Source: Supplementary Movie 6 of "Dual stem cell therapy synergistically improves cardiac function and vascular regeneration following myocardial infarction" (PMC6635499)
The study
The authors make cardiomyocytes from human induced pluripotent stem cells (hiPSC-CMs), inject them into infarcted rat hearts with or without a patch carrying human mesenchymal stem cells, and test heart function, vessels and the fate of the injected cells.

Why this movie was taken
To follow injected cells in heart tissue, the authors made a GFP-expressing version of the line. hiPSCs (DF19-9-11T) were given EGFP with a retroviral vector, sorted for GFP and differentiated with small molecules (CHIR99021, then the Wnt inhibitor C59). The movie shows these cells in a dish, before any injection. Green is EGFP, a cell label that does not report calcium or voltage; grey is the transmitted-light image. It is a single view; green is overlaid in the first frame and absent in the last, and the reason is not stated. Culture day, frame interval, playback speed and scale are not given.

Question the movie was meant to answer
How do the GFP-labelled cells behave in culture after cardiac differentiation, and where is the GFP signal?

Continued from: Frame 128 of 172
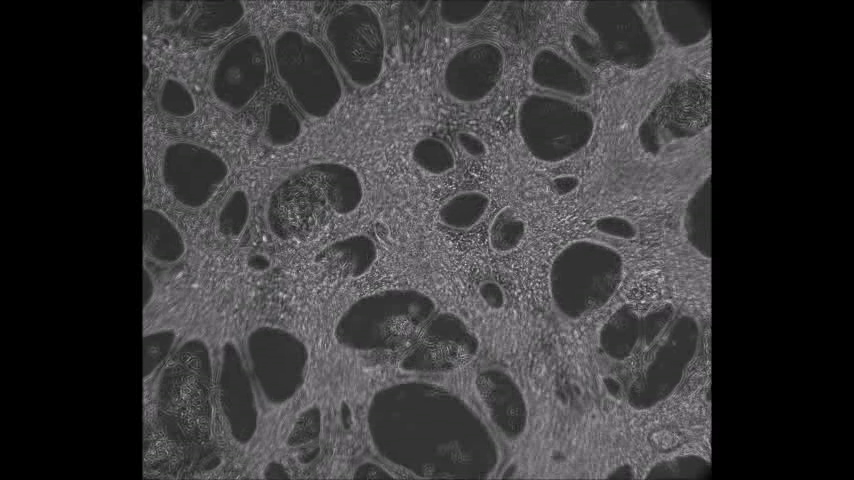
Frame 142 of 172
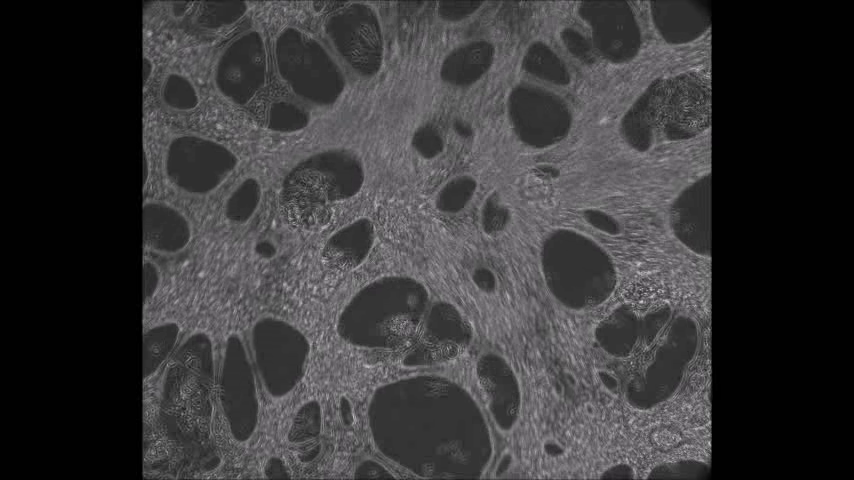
The network finishes its fifth relaxation and starts a sixth contraction. As the lowest strands resolve into grains, openings on the right shift slightly left and up, before shortening deepens in at least two steps. Central openings rise, left-hand ones move right and up, the slit beside the right-hand band nearly closes, and streaks spread through the upper centre and right. In the last step the upper openings already turn back down while the middle and lower network still rises. Lower-left cells stay grained and move least.

Because the small inward shift continues in the contraction's direction and grows with each update, it looks like gradual early shortening, though slow elastic rebound may contribute. Myocytes activated first may take up slack before calcium-triggered shortening in coupled neighbours adds force.

A rounded, granular patch stands out beside the closing slit because it neither streaks nor moves while the slit slides to it. It is probably cells or material attached to the dish or lying in another plane, separate from the contracting layer. An EGFP island lay at this spot earlier, so it may be labelled cells.

Similarly deep contractions again recur about 24 frames apart, supporting steady automaticity, probably from pacemaker-like myocytes whose location remains unknown.

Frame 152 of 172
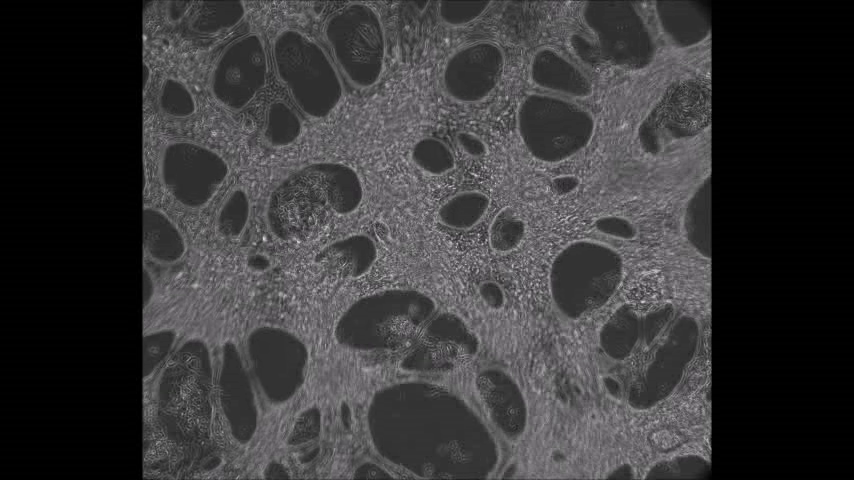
The sixth contraction peaks and relaxes in the same order as before. Upper openings drop first while the slit beside the right-hand band closes fully and the lower tissue is drawn to its highest point, so upper myocytes are probably lengthening while cells to the right and below still shorten. The right-hand network then recoils outward and the slit reopens. Central cells finally resolve into grains, while the upper-right band, middle left and lowest strands still streak. The previous beat reached this state 24 frames earlier, so the tissue repeats its relaxation as well as its contraction, though late activation and elastic lag remain indistinguishable.

The granular patch beside the slit holds its place as the slit slides past it, and stays faintly visible in relaxed tissue, which supports the view that it is separate from the beating layer. Clumped material in the lower central opening likewise stays put while the rim above drops, suggesting that the beating sheet is only loosely anchored there and slides relative to its surroundings.

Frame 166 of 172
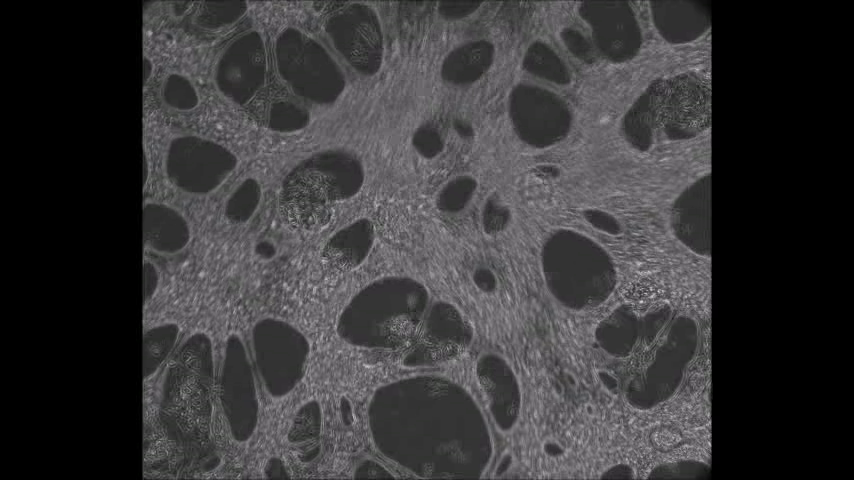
The network settles fully from its sixth beat and starts a seventh contraction. The lowest strands resolve into grains first; right-hand openings then edge left and up as faint streaks appear in the upper centre and right, and shortening deepens in at least two steps. This again favours gradual active onset over elastic rebound. Central openings rise, the slit beside the right-hand band nearly closes, and the lower left stays grained. In the last step the upper openings have already begun to descend.

Openings deform differently by region. Those in the upper centre shrink, as expected if the myocytes around them are shortening, while some lower and left-hand ones enlarge or lengthen toward the centre and the gap at the right margin widens, as if passively stretched. The upper centre is therefore probably a zone of strong active shortening pulling on weaker or later-activated tissue, though this does not locate the pacemaker.

The beat reaches this depth 24 frames after the last, so the steady spontaneous rhythm continues. The granular patch stays put as the slit slides toward it, again separate from the beating sheet.

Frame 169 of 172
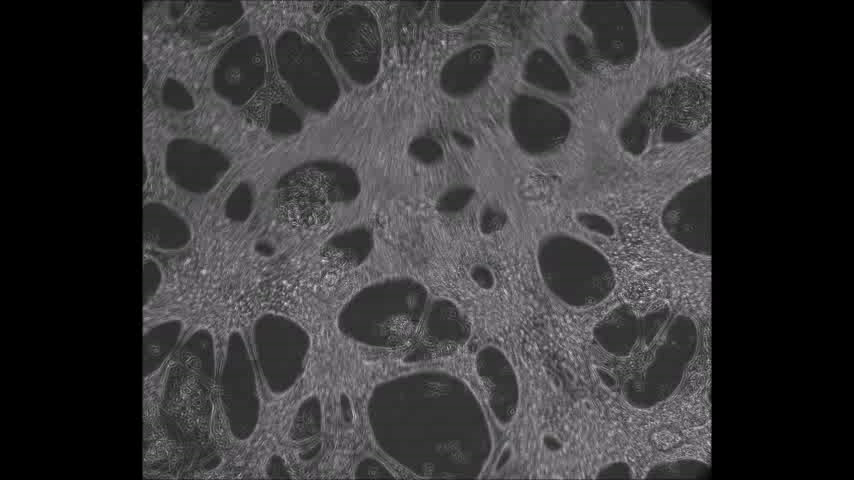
The seventh beat reaches its late peak: the upper tissue descends further while the middle, right and lower network is still drawing together. Upper openings drop and some lengthen downward, left-hand ones drift slightly outward, and the slit beside the right-hand band closes completely. Meanwhile lower openings rise, right-hand ones shift further left, and the gap at the right margin widens.

Tissue below and to the right is therefore not only holding tension but is still being moved inward, as in earlier beats. Small central openings flatten from above and below, so the middle shortens in that direction. Myocytes there probably still have high calcium and cycling cross-bridges, while earlier-activated cells above may be lengthening. This supports a downward shift of active pull during each beat, although elastic lag could contribute. Right-hand and lower-right cells regain grain, as expected near motion reversal. The change arrives in one image update, so the peak's duration cannot be measured.

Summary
These human iPSC-derived cells form a coupled, contractile network with smooth-edged openings, and it beats spontaneously throughout. I saw seven contractions, deep by about frames 19, 43, 70, 94, 118, 142 and 166. Matching phases recur after about 26, 25 and then steadily 24 frames; the rate in seconds is unknown. Only about seven distinct images cover each beat, but the sampled phase drifts slightly from beat to beat, so these are separate beats and not a replayed clip. Each beat starts with a slow inward creep, then fast shortening toward the upper centre: openings move inward, a small right-hand one narrows to a slit, and the right margin is stretched. Upper tissue then descends while middle and lower tissue is still drawn in (clearest at frames 46 and 169); the lower tissue right of centre moves last and farthest, about 4% of the field's width. General recoil follows, and the lowest strands settle last (frames 32, 80, 118). From other cardiomyocytes, I infer that pacemaker-like cells excite neighbours through gap junctions, calcium drives sarcomere shortening, and calcium removal plus elastic recoil restores length. EGFP is shown until frame 79, with abrupt display changes near frames 32 and 46, and is gone at frame 80.

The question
Partly answered. The differentiated culture beats rhythmically as a connected sheet, clearly shown by comparing relaxed tissue (frames 29, 80) with contracted tissue (frames 43, 118, 169). This supports functional cardiomyocytes, although some cells may be dragged passively. EGFP lies mainly over the cellular network and is patchy, brightest in the right-hand band and a central island (frames 1, 43, 78); later haze over openings is not cell label. The EGFP pattern stays almost in place, shifting by less than 1% of the field's width while tissue moves several times farther, so it cannot show which individual beating cells carry EGFP. Its loss at frame 80, with tissue intact and beating onward without a jump, is a display change. Cardiomyocyte identity and purity need other markers.

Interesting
Upper tissue peaks and releases one to two images, roughly one to two sevenths of a beat, before lower tissue in every beat. The order is well supported, the cause uncertain. In another hiPSC cardiomyocyte sheet about 1.4 mm across, excitation was mapped at 1 ms intervals and the order of contraction did not follow it (PMC7511828), so local contraction speed or elastic lag may matter more here than conduction; the scale and rate needed to test this are missing. Voltage or calcium imaging would map activation, ideally with contraction blocked by blebbistatin; local pacing should then change the order if conduction sets it.

EGFP is uneven although the line was GFP-sorted. EGFP-bright strands look smoother in transmitted light, so thickness, packing or cell type probably contributes. Silencing during differentiation is also plausible and would make injected cells undercounted in hearts: it was strong for randomly integrated transgenes in mouse iPSCs (PMC4167328), yet fluorescent-protein transgenes persisted in a targeted human study (PMC10876724). My confidence is low to moderate. Co-staining for troponin T, human nuclear antigen and EGFP, with flow cytometry before and after differentiation, would test it.

Mechanical behaviour varies by region: the zone of strongest compaction moves from the upper centre to the middle, the right margin stretches, the lower left and lower-right corner move little, and the slit slides past a fixed granular patch. That patch sits where an EGFP island lay, so it may be labelled cells outside the beating layer. Strong myocytes may be pulling weaker or non-myocyte tissue that is loosely anchored. I am confident in the motion, less so in its cause. Strain mapping, traction force microscopy and staining for sarcomeres, fibroblast markers and focal adhesions would help.

